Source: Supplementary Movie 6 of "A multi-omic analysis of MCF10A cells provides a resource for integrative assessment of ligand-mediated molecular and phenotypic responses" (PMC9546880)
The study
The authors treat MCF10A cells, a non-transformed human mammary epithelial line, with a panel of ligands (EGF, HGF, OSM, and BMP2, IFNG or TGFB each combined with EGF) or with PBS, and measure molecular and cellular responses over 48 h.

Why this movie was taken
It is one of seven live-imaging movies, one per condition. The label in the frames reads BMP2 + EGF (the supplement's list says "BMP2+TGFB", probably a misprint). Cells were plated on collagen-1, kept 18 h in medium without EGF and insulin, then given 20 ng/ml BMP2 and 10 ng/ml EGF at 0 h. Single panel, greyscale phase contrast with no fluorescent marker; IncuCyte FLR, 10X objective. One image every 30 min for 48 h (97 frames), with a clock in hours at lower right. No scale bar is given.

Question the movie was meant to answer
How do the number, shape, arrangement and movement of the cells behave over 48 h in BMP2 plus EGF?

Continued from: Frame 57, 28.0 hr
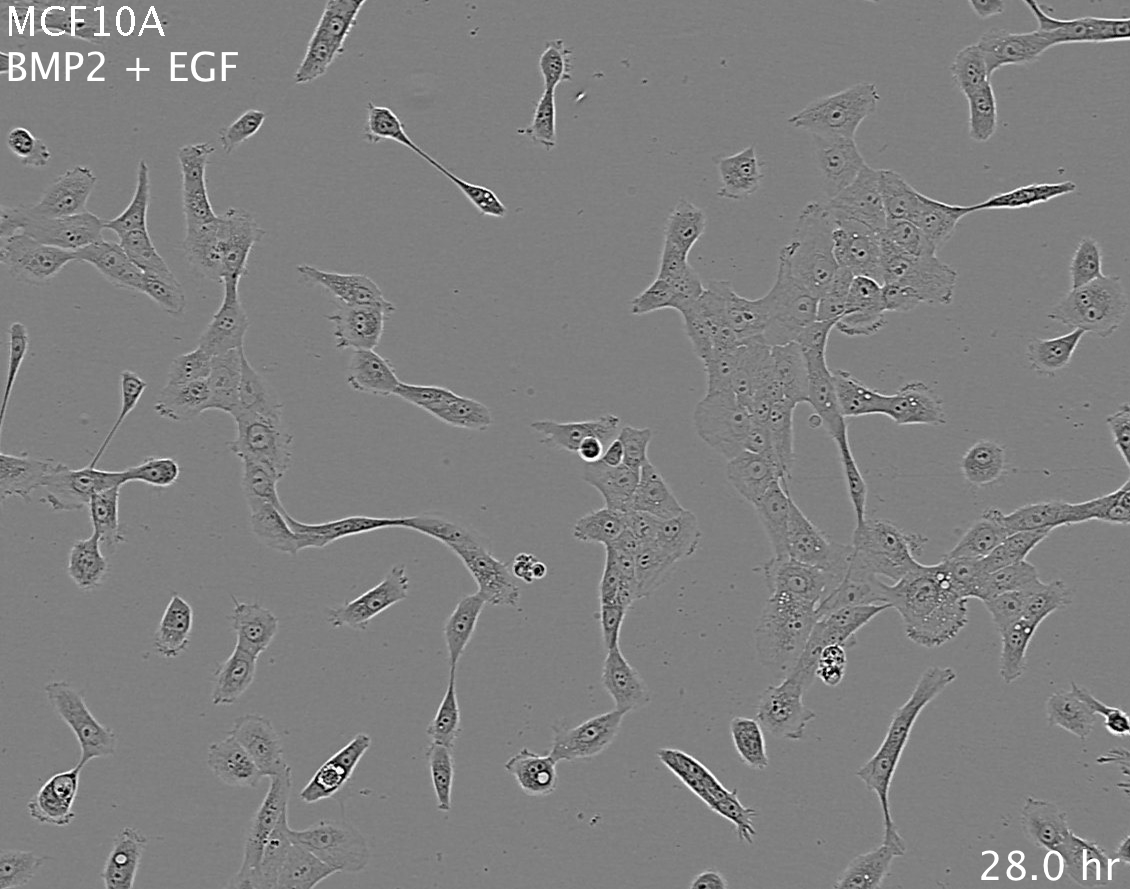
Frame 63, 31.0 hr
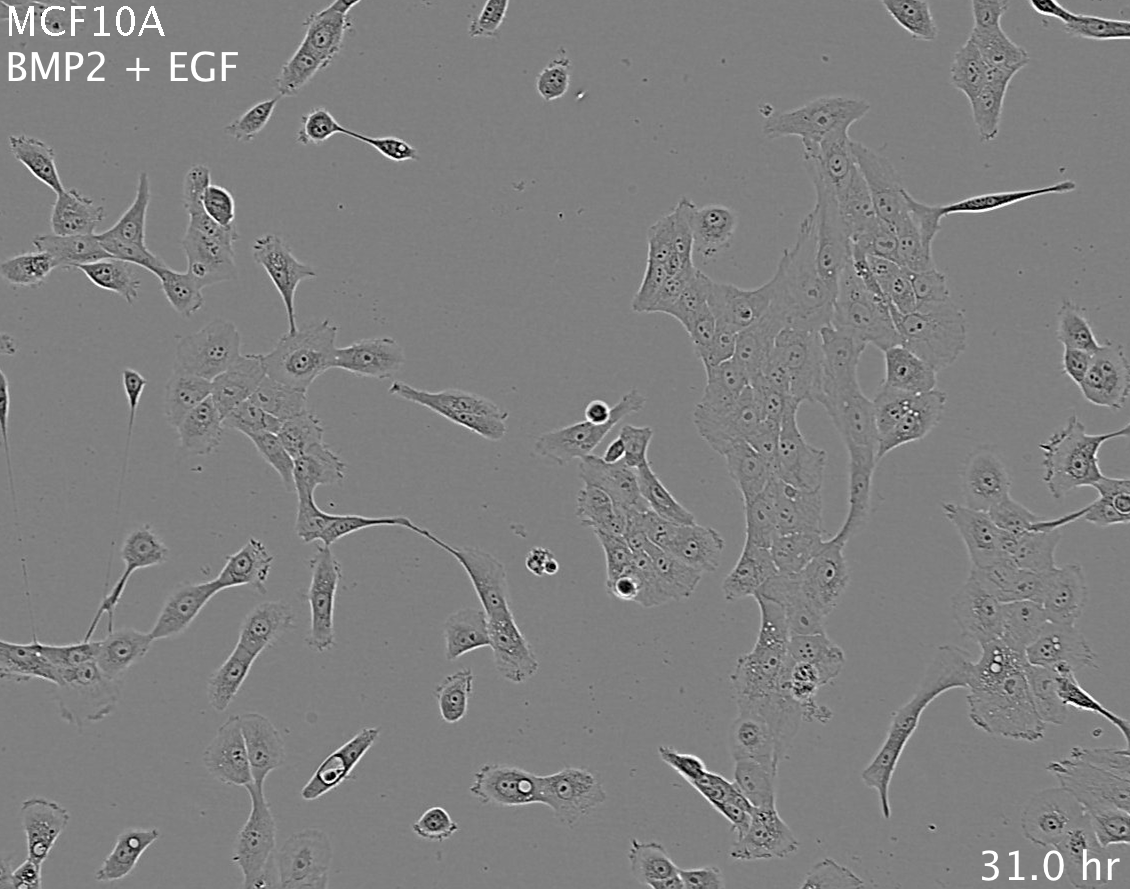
Cells are consolidating into sheets by division and docking, while traction still cuts narrow links. The left-centre column's upper neck thins to a thread and snaps by 29.5 h, and its freed top cell flattens. A neighbouring trio meets the column by 30.5 h, while a column cell rounds at 30 h and is replaced by two apparent daughters within 30 min, so the group broadens into a sheet again.

The largest island recruits a single cell on its left arm and extends downward, incorporating daughters of the round cell below it. An island cell rounded at 29.5 h divides by 30 h and its daughters soon respread. However, its broad link to the right-hand cluster thins by 29 h and then breaks, so that contact was not durable either.

At left, one cell stays in place as its departing neighbours draw its thread out severalfold, suggesting strong matrix anchorage. The group then spreads back and re-engages a tethered cell. The upper doublet, by contrast, stretches and separates by 30 h.

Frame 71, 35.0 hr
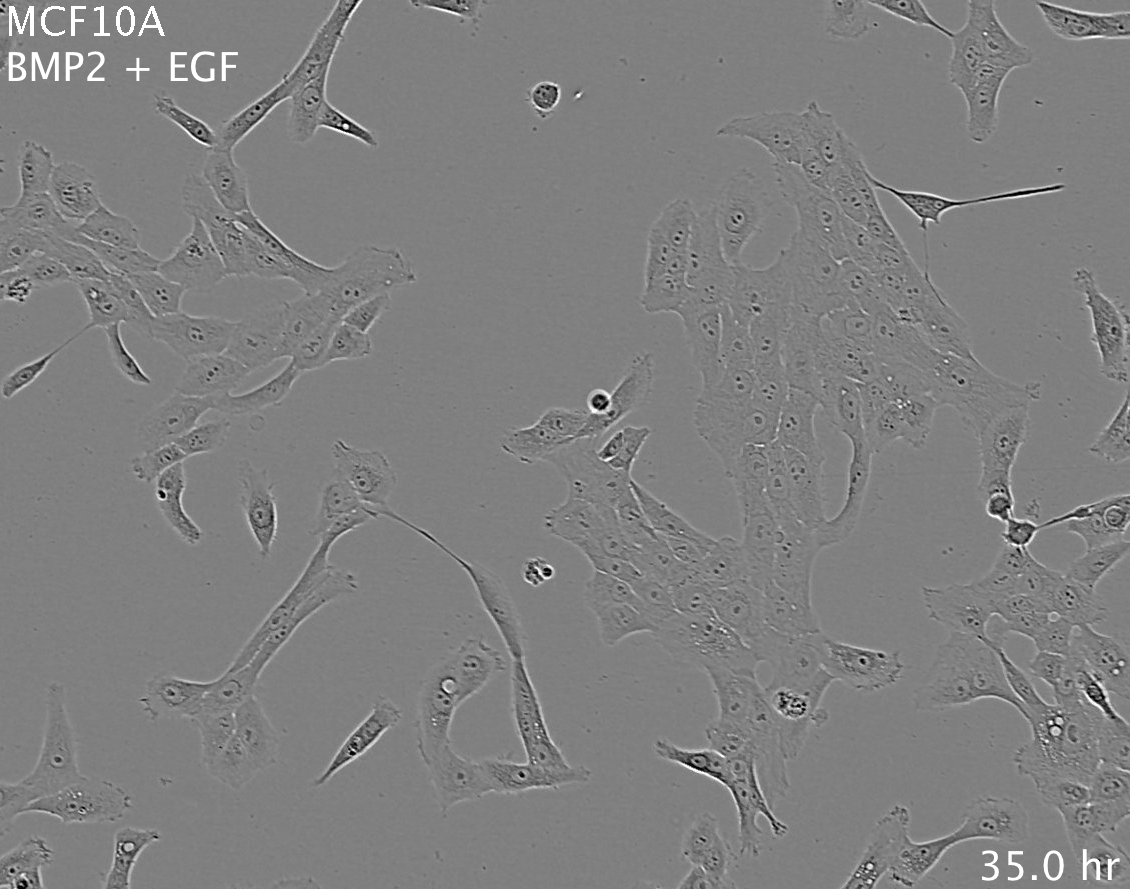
The population now shifts toward collective sheets, as division adds cells and migrating groups fuse. The compact cluster spreads against the largest island's lower flank and merges by 34.5 h. At left, two groups join into a broad sheet, connected through a neck to the upper chain. Such broad fronts probably share traction across many cadherin junctions, so they should resist rupture better than threads.

Narrow links still fail: the island's slender right arm loses its lower attachment around 33–34 h. The left-centre sheet releases the base of the old spindle trio's long bridge, but newly joined lower cells keep it anchored. The anchored left cell loses its thread by 32 h, after holding one since about 14 h, yet stays put, supporting strong matrix attachment.

Island cells divide by 32.5 and 33.5 h, and their daughters respread. The right-hand cluster also proliferates and reaches the island by 34.5 h; two small round cells at that junction at 35 h may be daughters. The bright sphere on a central cell has persisted since about 12 h without dividing, so an attached dead cell is likelier than mitosis.

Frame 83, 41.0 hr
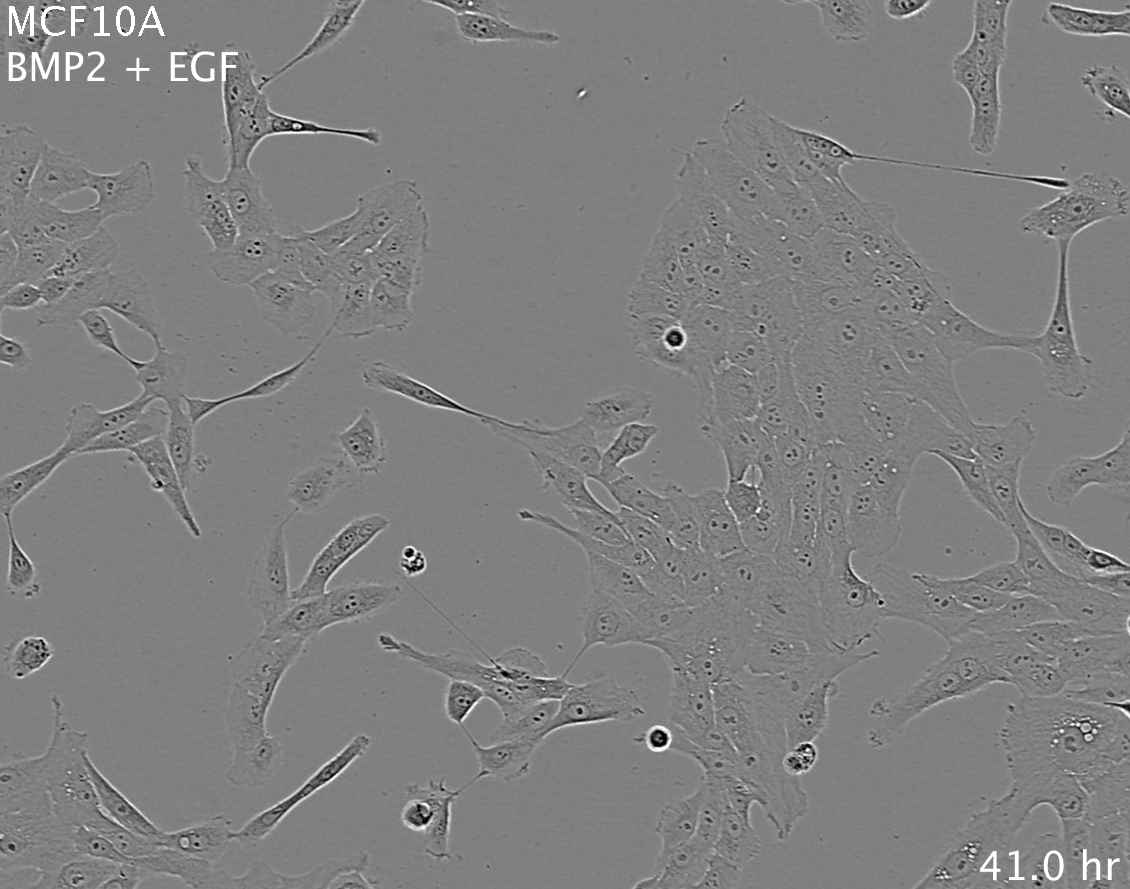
The largest island now behaves as a growing sheet: its internal gaps largely close, its slender right arm is absorbed, and it meets the right-hand cluster along a wider front. Local division feeds this, with rounded cells inside the island at 38 and 40 h, while spreading probably seals the gaps. At its upper right, the spindle cell that once held the long tether is drawn into the sheet while its tail tip stays fixed, suggesting that matrix release lags behind cell advance.

Elsewhere, a left-centre single cell divides by 36 h and a column cell by 37 h; both daughter pairs flatten within an hour. The arched lower group opens but links to the island by 39 h.

I overstated broad fronts' strength: the left sheet splits by 38 h. The old trio's bridge, stretched very thin, loses its left-hand cell by 40.5 h, around when a cell at that end rounds, and a free strand remains. The bright sphere, still undivided, ends up on the island's edge, consistent with a dead cell carried passively.

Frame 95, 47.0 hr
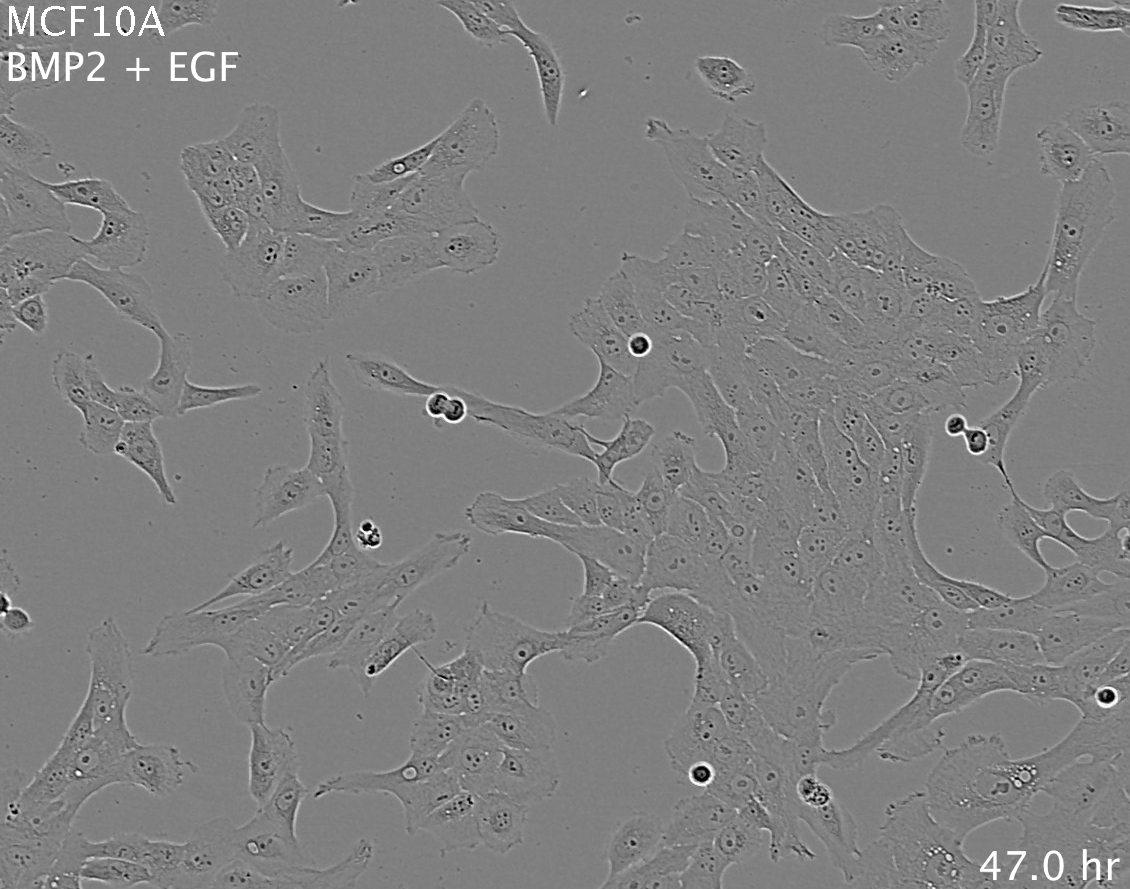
Collective spreading now knits many groups into sheets, with division adding cells, yet junctions between them remain breakable. The arched lower group opens into a ring at 43 h, fills its gap by 45 h and is a compact sheet by 47 h, linked to the largest island by a drawn-out cell. Its bridge to the left-centre column, formed by 44 h, opens at 46.5 h as a bridging cell rounds, leaving a thread; small flat cells in its place at 47 h suggest division. Mitotic rounding has probably weakened this junction, although traction may contribute.

The spindle cell's long tail, still anchored at 42 h, is gone by 43 h; the cell then shortens into the sheet's edge, supporting delayed matrix release. The upper-left sheet recaptures its drawn-out cell as a broad peak, and the island's right side joins neighbouring cells, nearly enclosing a gap whose smooth concave border probably carries actomyosin tension.

Two island cells, round at 46 h, have flattened by 46.5 h, consistent with division. Bright pairs at 47 h may be newborn daughters, or dead bodies. The old sphere remains undivided, still consistent with a dead cell.

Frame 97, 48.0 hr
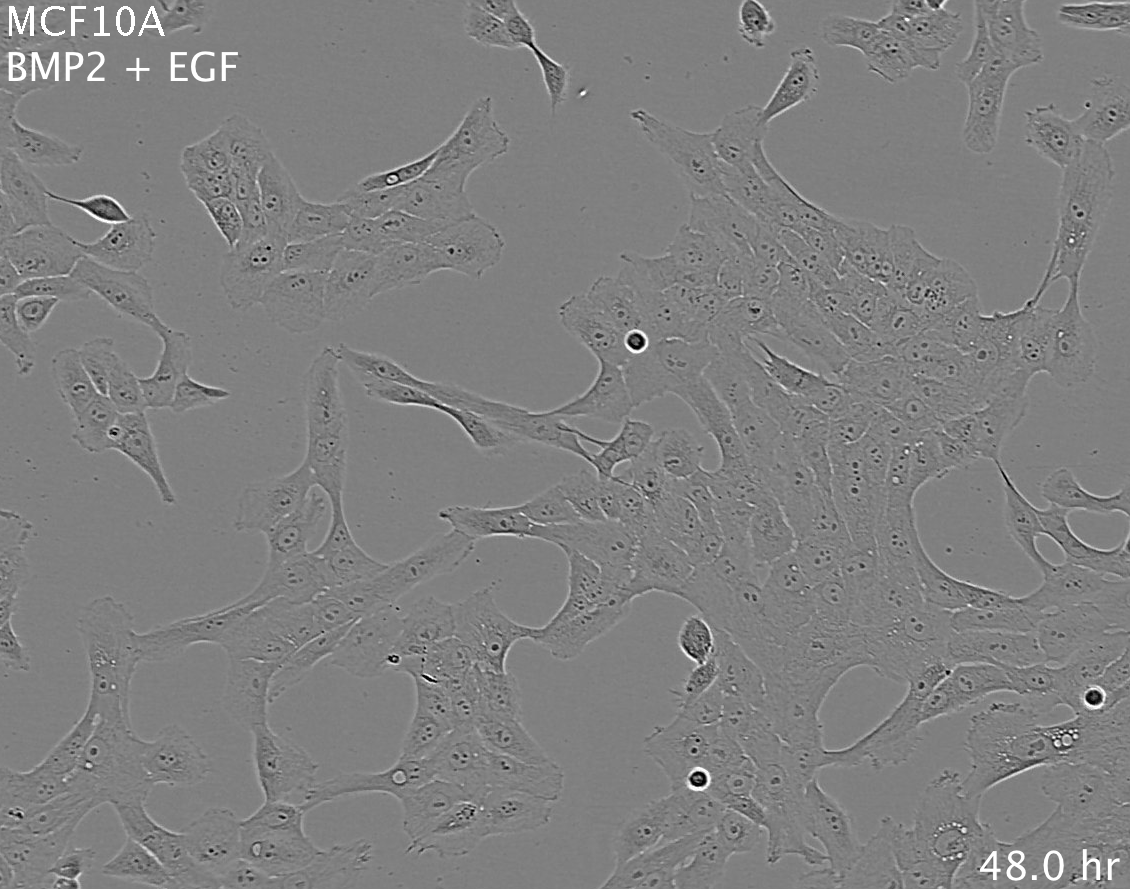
Division and re-contact are still building sheets at the end of the movie. The bright pairs at 47 h on the narrow chain and the island's right edge flatten by 47.5 h, so they were newborn daughters, not dead bodies, and they restored adhesion within 30 min. A drawn-out cell on the island's lower concave edge rounds by 47.5 h. An oval cell with a smaller one below by 48 h suggests division, though recoil is possible.

The compact lower sheet's thread to the left-centre group becomes a broad bridge as the intervening cell spreads, so its failure was temporary. That group also touches the island's left arm, and a single cell docks on the island's top. The fragmented body beside the column disappears by 48 h, probably by detaching.

Over 48 h, quiet, compact cells became motile, exchanged neighbours, and proliferated into larger, interconnected but still unstable sheets. This fits EGF-driven motility and growth; BMP2's share needs the EGF-alone movie.

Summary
MCF10A cells use integrins to grip collagen and cadherin junctions to hold neighbours. In other work, EGFR signalling raises protrusion, motility and cell-cycle entry, while BMP2 changes transcription through SMAD1/5/8. At 0 h the starved cells were mostly compact, either single or in small islands. Ruffles appeared within 1 h, and most spreading and elongation followed after 2–3 h. From about 6 to 12 h, traction broke many contacts, freeing cells as spindles or rounded, spiky cells, while the largest island kept spreading. Migrating cells soon found new partners, so by 16.5 h threads and chains linked groups, although many links lasted only an hour or two. Divisions were clear from 7 h and frequent after about 12 h, and daughters often respread within 30–60 min. From about 31 h, division, docking and spreading enlarged the sheets and closed many internal gaps. Narrow necks still snapped, and one broad sheet split by 38 h. A few cells apparently died. By 48 h much of the field held interconnected but open sheets.

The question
The movie answers this clearly for the combined treatment. Cell number rises roughly threefold by eye and covered area about fivefold (0.0 versus 48.0 h), with many visible divisions, though cells also cross the field edges. Shape moves from compact to spindle and tethered (16.5 and 21.5 h), then to flat sheet cells, while spindles persist at edges. Arrangement changes from scattered small groups to chains (28.0 h) and large connected sheets (48.0 h). Cells migrate actively, swapping neighbours early and moving more collectively later. In the study's EGF-alone movie, cells go through the same sequence and also reach large sheets, while in PBS they barely move and cover little new area. EGF is therefore sufficient for these behaviours and probably drives them here. One field per condition cannot show whether BMP2 changes their size or timing.

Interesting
1. Some cells divided at 7–8 h, early for exit from deep G0. Starvation may have left them in late G1 or beyond. Divisions this early also appear with EGF alone, so they do not need BMP2. The divisions are certain; their origin is a guess. FUCCI or a CDK2 reporter, imaged through starvation, would show each cell's starting phase.

2. One thin tether, near the upper-right chain, was drawn from a broad neck in an existing column at about 3–4 h. It lasted until about 28 h, when its cell closed on the chain, and outlived that cell's opposite matrix anchor. Other threads snapped within hours, though an anchored cell at left kept one from about 14 to 31.5 h. The broad starting neck, with no division seen, favours a reinforced cadherin–actin contact over an unfinished cytokinetic bridge, but its nature is unproven. Fluorescent E-cadherin, actin and midbody markers, with laser cutting, could distinguish these.

3. One rounded cell was replaced by three bodies at 23.5 h. They later elongated, and one moved away. This may be a tripolar mitosis with viable daughters; my confidence is moderate, because an arriving cell could mimic it. H2B and centrosome reporters at 2–5 min intervals would test it.

